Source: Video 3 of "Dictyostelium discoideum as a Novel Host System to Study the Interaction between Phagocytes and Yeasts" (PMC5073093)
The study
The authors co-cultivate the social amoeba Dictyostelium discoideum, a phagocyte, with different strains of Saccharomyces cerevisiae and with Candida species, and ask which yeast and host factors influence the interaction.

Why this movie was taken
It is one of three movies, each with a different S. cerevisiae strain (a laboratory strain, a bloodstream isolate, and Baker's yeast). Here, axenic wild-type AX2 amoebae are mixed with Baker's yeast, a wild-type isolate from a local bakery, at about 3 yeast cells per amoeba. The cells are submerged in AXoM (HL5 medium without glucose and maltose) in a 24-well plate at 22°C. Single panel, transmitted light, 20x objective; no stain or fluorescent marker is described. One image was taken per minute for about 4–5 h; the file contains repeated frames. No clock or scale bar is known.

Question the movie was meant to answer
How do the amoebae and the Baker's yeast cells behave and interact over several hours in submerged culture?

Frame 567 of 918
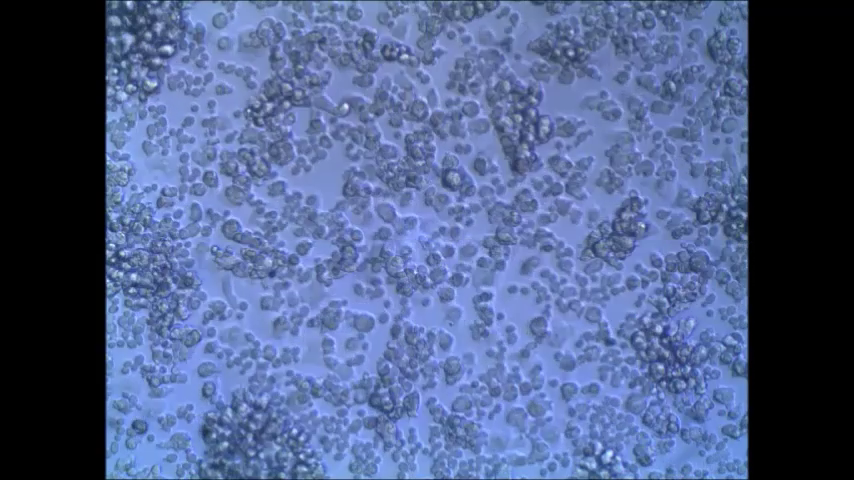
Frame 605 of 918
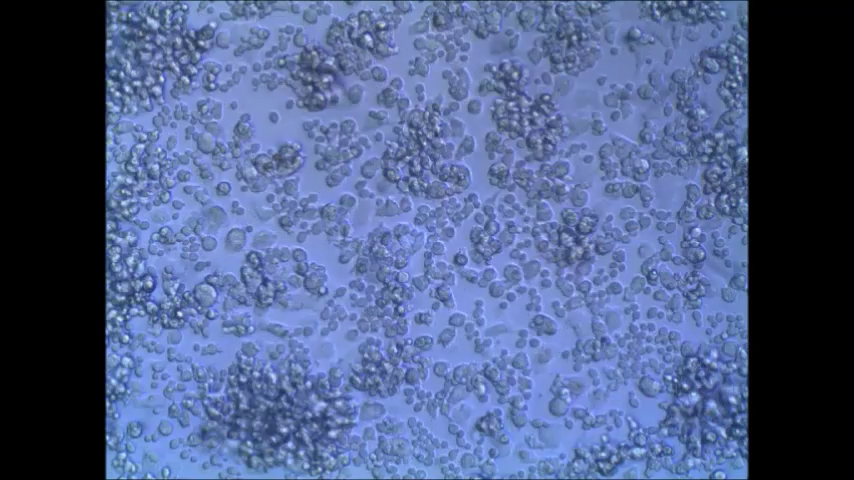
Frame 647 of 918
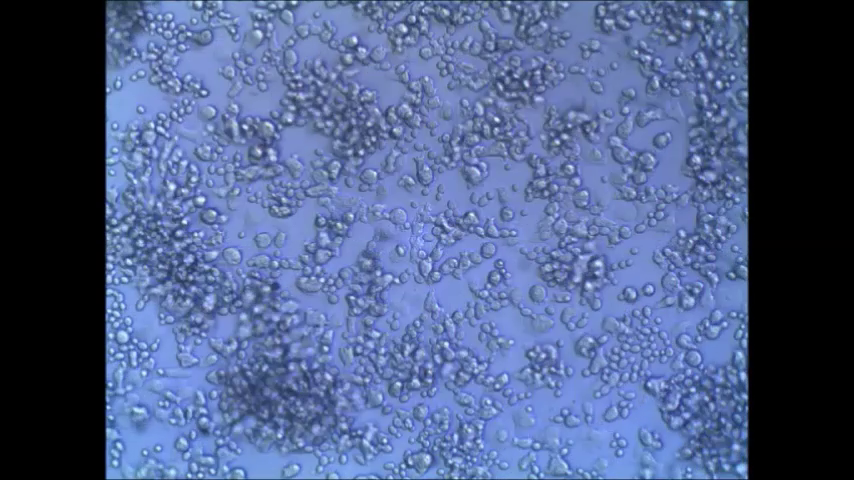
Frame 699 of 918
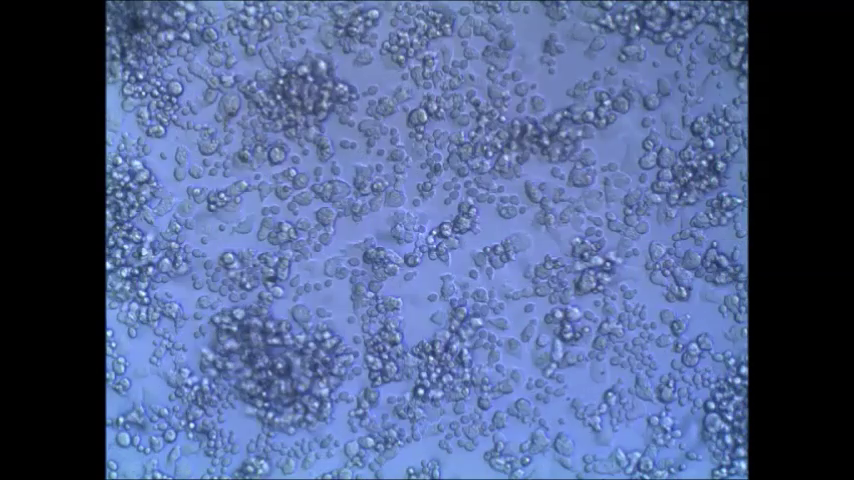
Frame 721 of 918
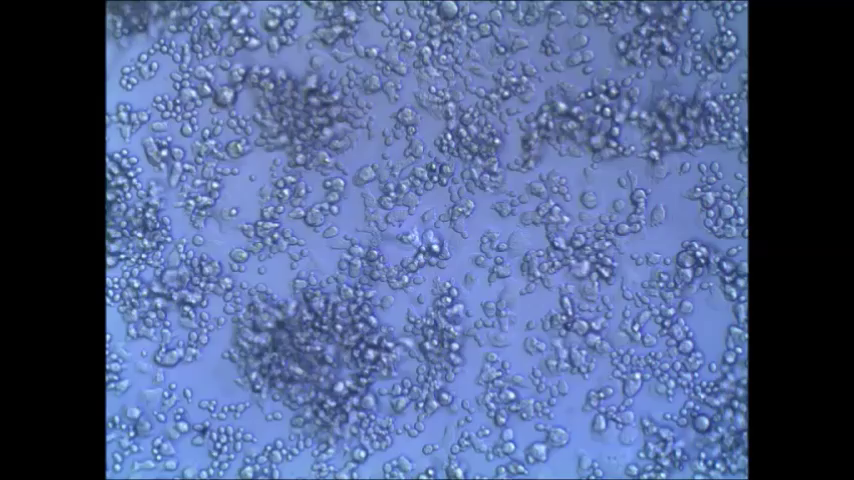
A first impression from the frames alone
Heap rims develop a radial, bristle-like order of elongated cells. Rim cells of the thick heaps lie with long axes pointing outward. This is hinted at in frames 605 and 721 and clear at the lower rim of the left heap in frames 913–915. Amoebae may be anchored inside and pulling outward, or pointing inward while joining. One untested idea is a gradient made by the heap itself, such as oxygen depletion by crowded yeast and amoebae, or a secreted attractant. Dictyostelium is known to respond to oxygen and chemical gradients. Steep defocused flanks could exaggerate the effect.

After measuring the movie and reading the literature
Edge cells of amoeba–yeast heaps point outward, weakly
In two large heaps of amoebae and baker's yeast in one movie, half of the longest cell bodies at the edge (166 of 332 detections) lie along spokes from the heap, where a third is expected by chance; the movie cannot show why, or which end of the cells leads.

Amoebae and baker's yeast, scattered at first, gather over this movie into a few thick heaps. The first reader saw long cells at the rims of the largest heaps pointing outward like bristles. What cannot be tested comes first: there is one movie with large heaps, two heaps in it carry the result, and nothing in the images identifies the cells, their leading end, or any oxygen or chemical gradient. Motion at the rim could not be read, since only 405 of 2702 patches matched between frames.

What is seen is a modest alignment. In 28 unique late frames, 166 of 332 of the longest rim bodies lie within 30° of the outward direction and 67 within 30° of the tangent; on the flat ground nearby the figures are 198 and 173 of 577. The two heaps agree, with positive means in 26 of 28 and 22 of 28 heap-frames. These are repeated detections, not independent cells. A texture measure agrees. Heap-free texture given the shading and blur of a heap shows nothing, nor do the same positions in early frames or the other movies. The image has a fixed diagonal grain; without it the bias remains, in seven of eight directions around the heap, weakly at west.

Several results limit the claim. Frames 560–610 are not significant, and the rise is not steady, dipping at 780–815 before the maximum at the end. Drawing the rim more loosely cuts the count to 166 radial against 129 tangential of 431 and the texture bias to 0.020. Small clumps in all three movies show no bias. Size cannot be separated from time.

The likeliest cause is plain: elongated amoebae adhering to a rounded, compacting pile and splaying from its flank. This is inference; bias follows compactness in one heap and not the other. Starving amoebae heading inward is a strong rival. The authors name flocculation and starvation, and their own test shows Baker's yeast alone not settling as flocs in rich medium (Figure S2), which hints that amoebae help build the heaps. Escape from low oxygen fits least: published hypoxic amoebae are elongated where direction is weak and round where it is strong. Refraction through a thick heap was not simulated and stays possible.

The paper reports clumps but not orientation. The nearest opened paper finds radial order of cell types in submerged aggregates. What is left as new is rim alignment in mixed heaps, a new case of a known kind.

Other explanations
(a) Starving amoebae chemotaxing inward (~28%). For: the authors suggest putative starvation; Baker's yeast alone did not settle as flocs in the authors' own test (Figure S2; YPD, 30 min, so another medium), which favours amoebae helping to build the heaps. Against: no inward motion found; the rim value is +0.37 ± 0.35 px/frame outward, but only 405 of 2702 rim patches matched and zero-lag correlation is 0.06, so the test is uninformative. (b) Outward pull or aerotaxis from a hypoxic heap (~8%). For: published aerotaxis and elongation in hypoxia. Against: there, elongated cells have low bias and biased ring cells are round, and these heaps compact. No oxygen data. (c) Optical effect of steep flanks (~14%). Against: shading and blur controls null, grain removal leaves the effect, in-focus long bodies in frame 913. For: oblique refraction by a thick heap was not simulated, and the effect depends on where the rim is drawn.

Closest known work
Nearest opened: PMC3515798 (passages). Same: submerged, static Dictyostelium aggregates, loose in ordinary air, radially symmetrical cysts at 70–100% oxygen. Different: its radial order is of cell types over days, in starved amoebae without yeast, not of cell axes. PMC8378850 (passages): outward aerotaxis in a confined flat colony; no heaps or yeast. PMC5073093 (source, passages plus whole supplement): same heaps, orientation not described. PMC6478855 and PMC9623536: abstracts in search results only; cAMP-guided aggregation and mound movement. Left as new: measured radial alignment of elongated bodies at the rim of mixed amoeba–yeast heaps.

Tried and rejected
Repeated frames removed. Field-centred anisotropy: small, changes sign across the field, also in M1/M2. Shading and defocus: null in synthetic controls. Fixed grain: real, removed from texture and bodies, effect remains. Three filter scales: all positive; changing threshold moves the bias band with the contour. Looser mask and ring: effect falls sharply. Dependence on heap area: rho 0.26–0.31, but frames are not independent and size is tied to time. Solidity: one heap of two. Patch tracking: uninformative. Polar unwrapping: distorted, not used. Planted random rods gave +0.022, so the texture measure has a small positive offset with rods. A check gave no output and was rerun as checks.

